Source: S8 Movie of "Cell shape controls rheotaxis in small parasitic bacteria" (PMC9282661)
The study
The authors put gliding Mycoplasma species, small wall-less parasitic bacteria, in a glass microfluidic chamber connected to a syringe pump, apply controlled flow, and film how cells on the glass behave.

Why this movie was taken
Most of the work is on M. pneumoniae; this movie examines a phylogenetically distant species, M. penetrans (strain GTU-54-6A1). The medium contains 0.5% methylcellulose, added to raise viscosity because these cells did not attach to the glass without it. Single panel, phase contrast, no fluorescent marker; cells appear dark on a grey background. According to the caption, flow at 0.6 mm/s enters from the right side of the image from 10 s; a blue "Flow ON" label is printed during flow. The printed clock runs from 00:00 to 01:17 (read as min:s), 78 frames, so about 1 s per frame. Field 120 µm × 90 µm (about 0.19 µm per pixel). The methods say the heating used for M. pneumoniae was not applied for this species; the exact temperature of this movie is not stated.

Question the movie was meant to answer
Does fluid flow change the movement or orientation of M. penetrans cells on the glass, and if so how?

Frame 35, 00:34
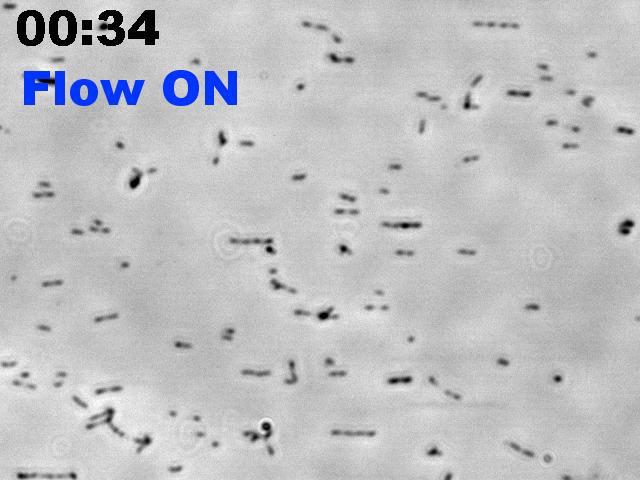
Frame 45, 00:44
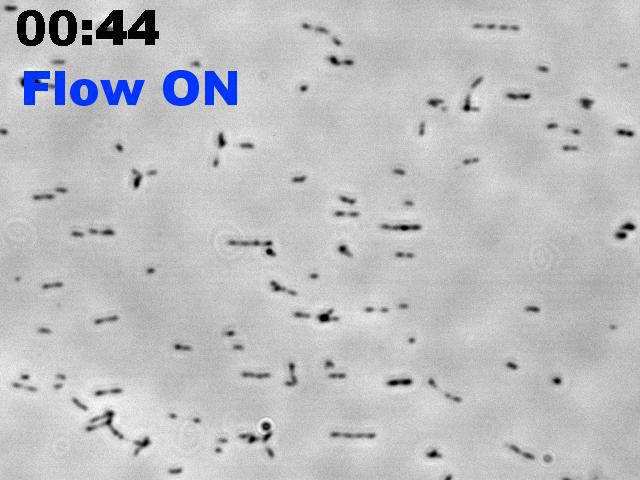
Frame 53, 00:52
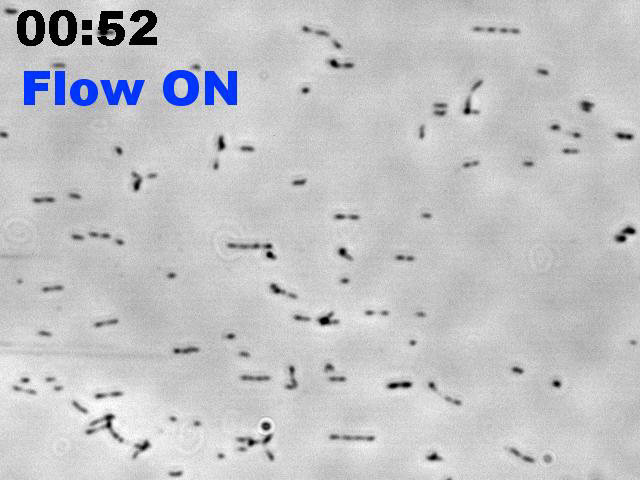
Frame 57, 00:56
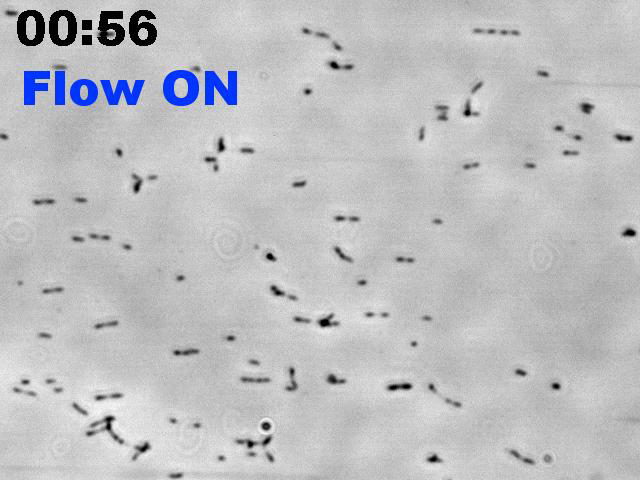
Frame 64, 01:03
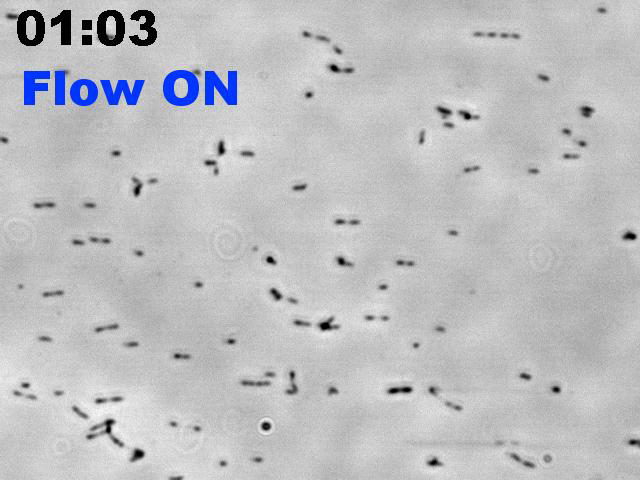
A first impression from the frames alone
Upstream gliders hold a steady offset to the clockwise side of upstream, as if turning bias and flow steering balance. Seen: after subtracting the drift of stationary neighbours, three separate gliders run upstream with the same sideways sense and roughly constant angle. The one that travels longest (about frames 38-78) is offset by about 20-25 degrees, a slow recently captured cell by about 25 degrees, and a fast upper-edge cell (frames 35-49) by about 15 degrees. Streaks from passing material are tilted by only about 1-3 degrees, so a tilted flow accounts for little of this. The offset is on the side expected from the mostly clockwise loops before flow. Inference: flow may not abolish the built-in turning but oppose it, so each cell settles at the angle where intrinsic turning rate equals the flow-aligning rate. That would make the angle a readout of turning torque. The notes recorded the veer but left a tilted flow open as a cause.

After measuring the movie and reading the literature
Upstream-gliding bacteria veer to the same side
In one film of the parasitic bacterium Mycoplasma penetrans, all 13 cells gliding steadily upstream against fluid flow moved along lines slanted to the right, the side to which this species mostly circles without flow; why they slant is not yet tested.

The decisive tests, reversing the flow and changing its speed, do not exist for this species. What follows establishes a slant, not its cause.

Mycoplasma penetrans glides in curves on glass, and the source paper says flow makes the paths straight and upstream. The first reader noticed that straight is not the same as directly upstream. After correcting the view's downward drift, pinned cells are still, while 13 of 13 steady gliders run on the clockwise side of upstream, 3 to 38 degrees, mean 22. Slow movers are mixed, 8 of 13, so the claim covers steady gliders in this one field. Streaks lie at 1.9 degrees and pinned cells at 6.9; tilted flow explains part of the angle, probably not most. Each cell keeps its own angle, with r=0.98 between halves of nine long tracks.

The side matches the species' handedness. Without flow, 47 of 52 sustained gliders in S7 turn clockwise, as do four of five hand-read loopers in S8. Two cells followed through flow onset became gliders at 25 and 38 degrees, the faster turner taking the larger angle. The single counterclockwise looper first went the other way, then crept slightly clockwise and detached. This is suggestive, from very few cells.

The mechanism is open. If turning and flow steering balanced at a tilted orientation, body and path should agree. The body averages 6.5 degrees, like pinned cells; the path lies clockwise of it in 13 of 13, by over 10 degrees in 9. That suggests crabbing: flow holds the body while the leading organelle pulls to the right. But body and path partly tilt together (r=0.63), and only two of four free loopers point off their path as crabbing predicts. Cells are about two pixels wide. I therefore rank crabbing and partial torque balance as about equal.

Other species do not follow. M. pneumoniae splits 63 of 125, as the paper reports. M. mobile leans the other way in 29 of 38, despite mostly clockwise turning before flow, although its flow axis is unmeasured. Clockwise turning alone does not predict the offset across species.

The paper's Fig 5B already draws seven M. penetrans tracks with this slant, uncommented in the passages I read. Diagonal upstream motion from chirality and flow steering is known in sperm, with related behaviour in E. coli. What remains new is a handed offset in a gliding mycoplasma.

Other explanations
1. Torque balance with tilted body, as in sperm (about 30%, shares the handedness cause). For: steady cell-specific angle; body-path correlation r=0.63; A and B show no off-axis pull before flow. Against: body only 6.5 deg versus path 22 deg, about the lean of pinned cells; blur or scatter could hide some tilt.
2. Tilted or secondary near-wall flow (about 15%). For: pinned bodies lean +6.9 deg, more than streaks at 1.9; only one field. Against: about 15 deg remains; individual cells hold different fixed angles; cross-flow would turn the body too.
3. Stage drift (under 2%). Right direction to mimic it, but pinned cells are still after correction.
4. Incomplete turning left over from loops (about 5%). Against: angles hold for up to 50 s; a cell first tracked during flow, frames 42-53, is at 33 deg.
5. Another chamber-specific or chance cause (about 10%): 13 cells from a single recording are not fully independent.

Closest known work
Nearest: PMC4031982 (sperm rheotaxis, opened by passages). Flow torque turns sperm upstream and is counteracted by a torque from beat chirality, 'resulting in a mean diagonal upstream motion'. Same: handed, diagonal upstream motion. Differs: swimmer near a wall rather than an attached glider. What is left as new: the handed offset in a gliding mycoplasma, and a path that departs from the body axis.
- PMC9282661 (source, opened by passages): same movie; draws the slanted tracks but calls them straight.
- PMC6668461 (E. coli, opened by passages): circling plus weathervane gives stable upstream orientation, with rightward bias. Differs: flagellar chirality, swimming.
- PMC7351478 (chirality-induced bacterial rheotaxis, not opened, listing only).
- PMC12393216 (Thermus upstream migration by pili, not opened, listing only): no handed offset in the visible opening.
Five searches found no report of a handed offset in rheotaxing gliding mycoplasmas; the source's reference 29 on gliding bias was not found or read.

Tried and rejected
- Incremental phase-correlation drift over-corrected x by about 5 px; replaced by cell-position drift.
- First body-angle routine lost most cells at its window border; replaced in a check.
- Automatic pre-flow tracking missed fast loopers: 8/13 clockwise, mean -5 deg/s, median +1.9; loopers then read by hand.
- An early S7 measure including slow, jittering cells gave 71/117 clockwise; 47/52 is for sustained gliders.
- Turning rate versus heading, to find the fixed point directly: too few off-axis points, uninformative.
- Angle versus speed or position: nothing significant.
- S3 and S4: too few tracks.
- S6: no usable streaks, so camera tilt is not excluded.
- No tool calls remain, so no further test could be run.

